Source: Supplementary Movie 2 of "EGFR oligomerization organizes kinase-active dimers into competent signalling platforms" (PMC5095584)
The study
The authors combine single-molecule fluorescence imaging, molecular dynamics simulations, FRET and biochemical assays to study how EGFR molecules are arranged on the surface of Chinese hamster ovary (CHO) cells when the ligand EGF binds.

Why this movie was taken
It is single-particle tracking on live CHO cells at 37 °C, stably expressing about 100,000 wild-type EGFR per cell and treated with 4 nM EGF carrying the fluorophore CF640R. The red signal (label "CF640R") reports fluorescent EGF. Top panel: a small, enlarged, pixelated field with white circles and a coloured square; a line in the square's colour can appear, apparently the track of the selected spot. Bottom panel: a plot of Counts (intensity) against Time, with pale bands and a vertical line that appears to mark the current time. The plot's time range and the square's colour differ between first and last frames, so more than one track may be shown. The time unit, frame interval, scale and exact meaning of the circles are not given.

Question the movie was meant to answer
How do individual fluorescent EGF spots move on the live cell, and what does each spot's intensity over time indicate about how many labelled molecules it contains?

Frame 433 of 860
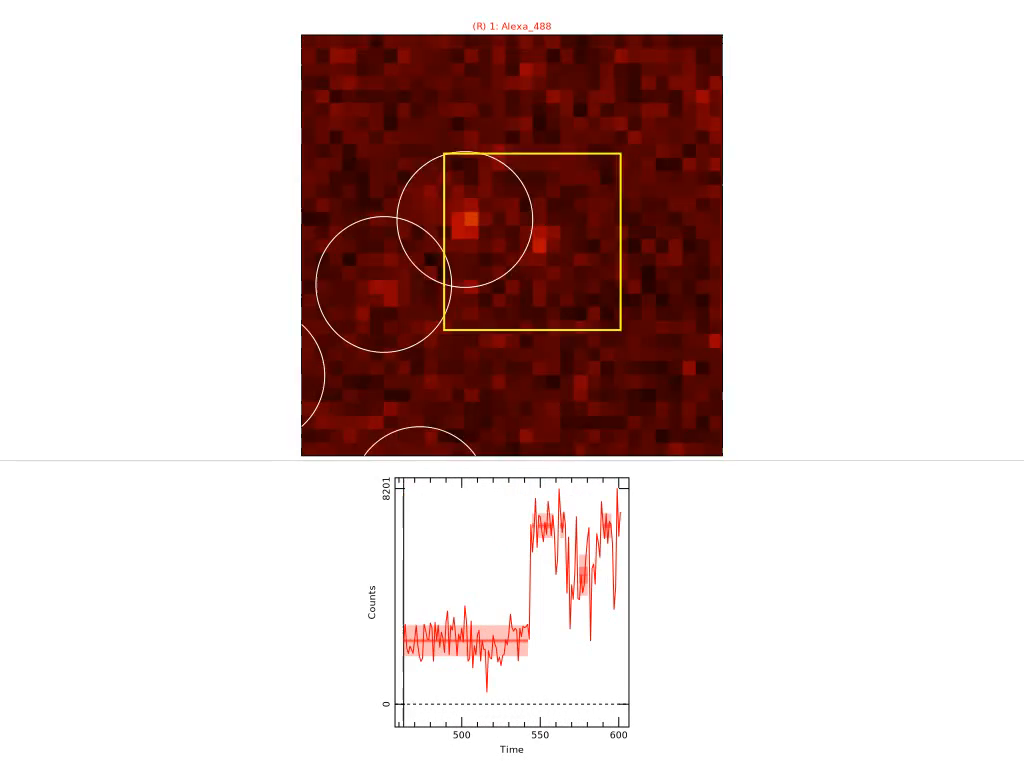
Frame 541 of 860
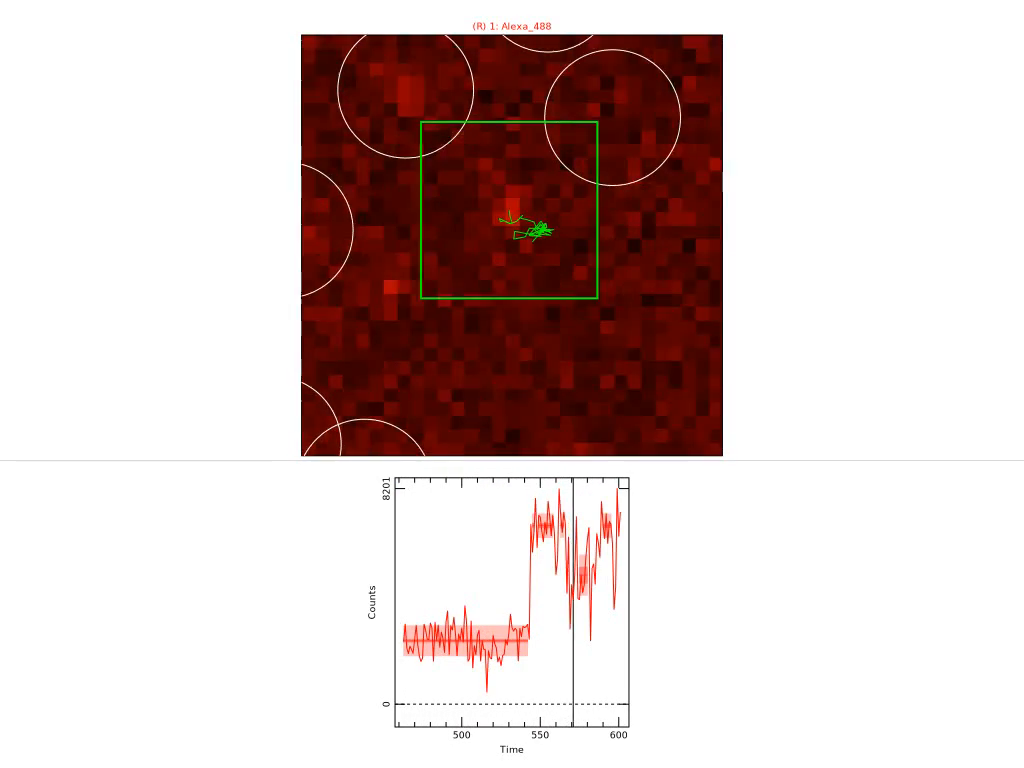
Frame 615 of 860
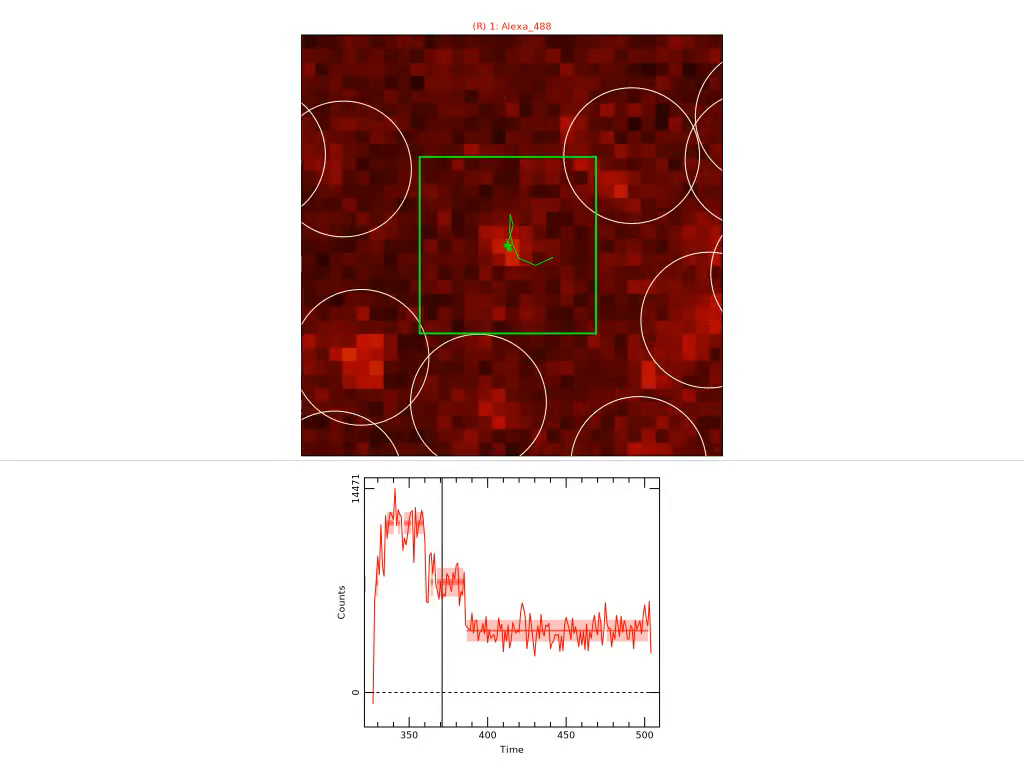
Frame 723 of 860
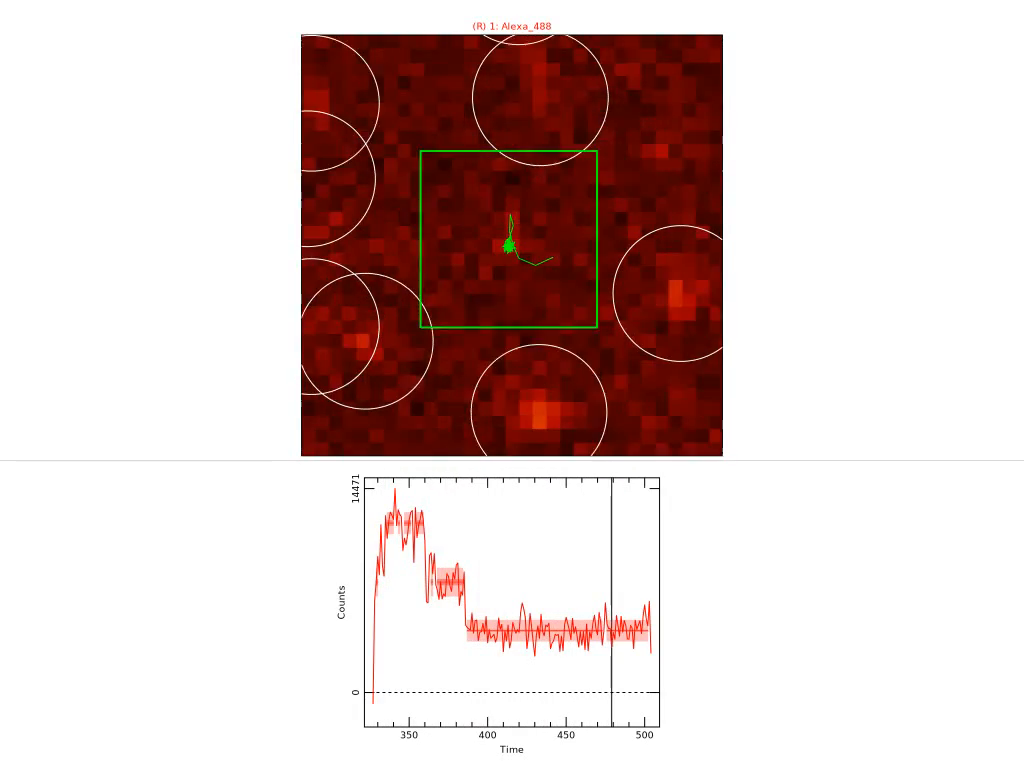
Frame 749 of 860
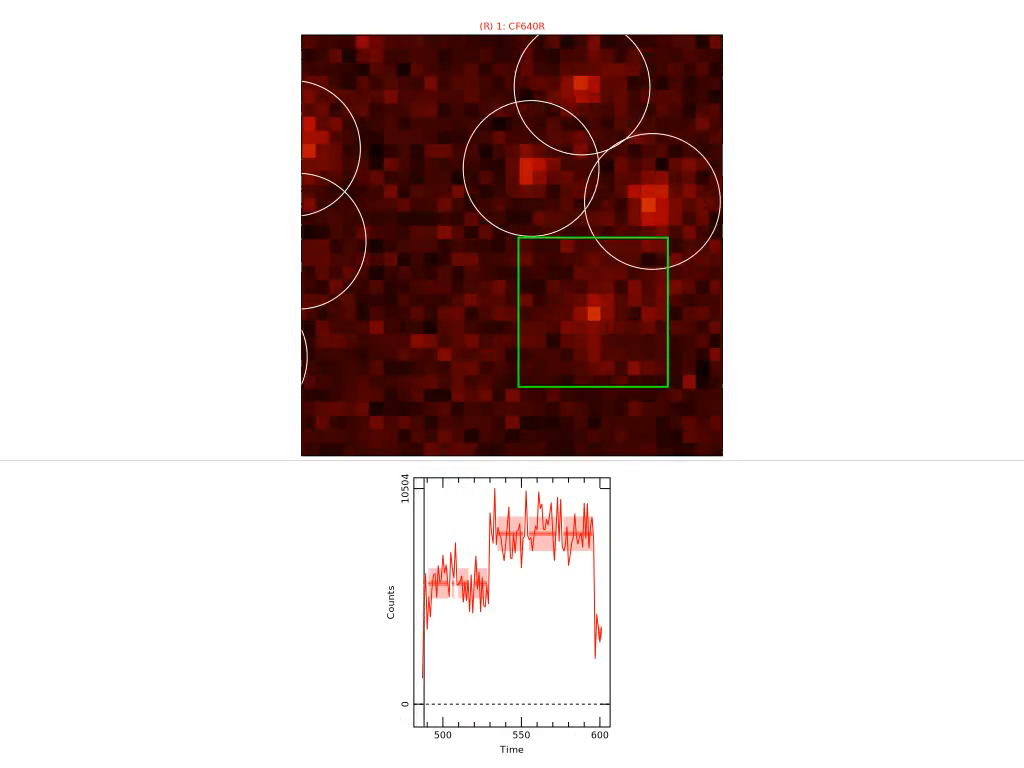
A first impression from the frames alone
Two modes of signal loss: evenly spaced steps, or a collapse of several units almost at once. Seen: the second and fifth traces fall through roughly three, two and one units, with the fifth staying on site. The third loses about 7,500 counts within about three time units, and the sixth falls from about 8,300 to 2,200 and then 4,000 within about two. Established: independent dyes normally bleach one at a time. Inference: the collapses look more like several ligands leaving as a group, for example a receptor pair separating from a larger assembly, or rapid withdrawal of a vesicle. The fourth record's rise, from about one to three units, would be the matching two-unit gain. No departing partner is resolved, and the collapses come just before the records end, so tracking failure remains a serious alternative.

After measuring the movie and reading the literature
Sudden large brightness drops in tracked EGF spots
In the two records pointed out, a tracked fluorescent EGF spot does lose about half or more of its light within about three camera frames, but the film cannot show how many molecules were lost or whether they left together, and similar drops appear in the companion movie made without added EGF.

What this film cannot decide comes first: with no one-dye standard, no second colour for the same tracks and no change of laser power, the cause of a sudden fall is untested.

The brightness of a tracked EGF spot is a rough count of the labelled ligands in it. The first reader saw some spots fade in even steps and two collapse, and proposed that several ligands left as a group.

Both collapses are real, 2 of 2. The third record falls from 11,300 to 3,500 counts within 2-3 time units, and the light at the fixed site halves. The sixth falls from 8,380 to about 3,600, also halving in the pixels, though one decoded frame follows.

The contrast between two modes is weaker. The first record also falls sharply at its end, and the 'even' falls are only roughly even. Measured against each record's lowest level, 2 of 9 falls in the six records exceed two units, and the sixth record's does not. In the Affibody movie, with no EGF, it is 3 of 6, one confirmed in pixels and staying on site. The drops are therefore not specific to EGF.

That count goes partly for the reader. Independent bleaching should give about 1-8% double falls for two or three dyes, so 5 of 15 is too many if the lowest level is one dye. But that level ranges from 950 to 5,800 counts among the main records, two dye labels appear, and the records are chosen examples.

The best-supported reading, about 55%, is that these spots are temporary composites that lose a part. The third spot gained about 8,800 counts, held the gain for about 60 time units, and fell to near its earlier level, slightly below it (800 against 961, p=0.037), on the same site. Large rises in other records show the traces are not pure bleaching. In the sixth, two sources fit better than one in 2 of 3 windows before the drop, and the remaining light shifts towards the second. Against this, all 6 control windows also prefer two sources, so overlap is suggestive only. No partner is seen arriving or leaving in the third record, and its surroundings do not brighten.

The source paper reports multiple bleaching steps and measures how long two-colour partners stay together, up to about 20 seconds, but I found no analysis of intensity falls. The nearest paper opened, the group's 2013 method, describes multi-level traces and sets aside crowded or shifting ones. What remains new is a description of a few falls. Group departure or withdrawal stays possible, about 15%.

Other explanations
(1) Departure of several ligands as one body, or rapid vesicle withdrawal: about 15%. For: more large falls than independent bleaching predicts (below); record 3 loses its light with no gain in surrounding rings (2.2-5 px: 1,716 to 756; 5-10 px: 5,982 to 5,575), which suits withdrawal but equally dye loss. Against: a residue remains on site; Movie 1 has the same falls; no partner is seen.
(2) Independent bleaching alone: about 10%. Simulated share of falls with two or more units in 2-3 frames is about 1-8% for 2-3 dyes, to 13% for 5 (number of dyes and lifetimes assumed). Observed 2 of 9 (main) and 5 of 15 (both movies) exceed two lowest-level units. At 5% per fall the arithmetic gives about 7% for 2 of 9 and under 0.1% for 5 of 15, which counts against it, but only if the lowest level is one dye. The records are hand-picked examples, so these are not rates.
(3) Miscounted units: about 15% that the falls are really single units. Lowest levels run from about 950 to 5,800 counts among main records and two dye labels appear. In record 3 the first level taken as one unit makes the fall about one unit.
(4) Tracking failure as the whole cause: about 5%. Against: fixed apertures lose signal in both records. It may add to record 6, where the fit moves. Record 6 ends at t=601, as does record 4, so its end is probably the end of filming (inference).

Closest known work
Nearest: PMC3641073 (opened in passages), the same group's FLImP paper on Affibody-labelled EGFR. Same: tracked spots with one to five or more levels, crowding, blinking, gaps filled by linear interpolation. Differs: it selects clean traces (a calibration sample excluded spots moving over half a pixel at the bleaching step) and, in the passages read, does not count double falls. What is left as new here is only a description of a few large falls, without a cause.
PMC5095584 (source, opened in passages): same data; pairing times in Supp Fig 10c; no multi-unit falls found.
PMC4648588 (opened in passages): immobile EGFR particles are brighter clusters, linked to clathrin pits; particle number can change by bleaching, internalisation or disassembly. Sudden falls not found in passages read.
PMC8395219 (opened in passages): immobile higher-order TRPV oligomers selectively internalised, over minutes.
PMC9131850: not opened, search listing only.

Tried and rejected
Tracking failure as sole cause (fixed-aperture loss). Focus loss in record 3 (width steady). Lateral departure in record 3 (no gain in rings). Two-source fit as proof of overlap: rejected as proof, since all 6 control windows also prefer two sources. 'Returns exactly to the pre-rise level': narrowed, since the residue is a little lower (p=0.037). 'A double fall is unremarkable': withdrawn after counting all falls. A faint patch near record 6 at 857 precedes the drop while the core is still bright, so it is not counted as a departing partner, though a single frame cannot exclude a link. Box detection first failed on many frames and was replaced. Digitising blurs steps by about one time unit and cut off the ends of Movie 1 records 3 and 4, read by eye instead. Displayed colours may clip at the brightest orange, so pixel ratios are approximate.

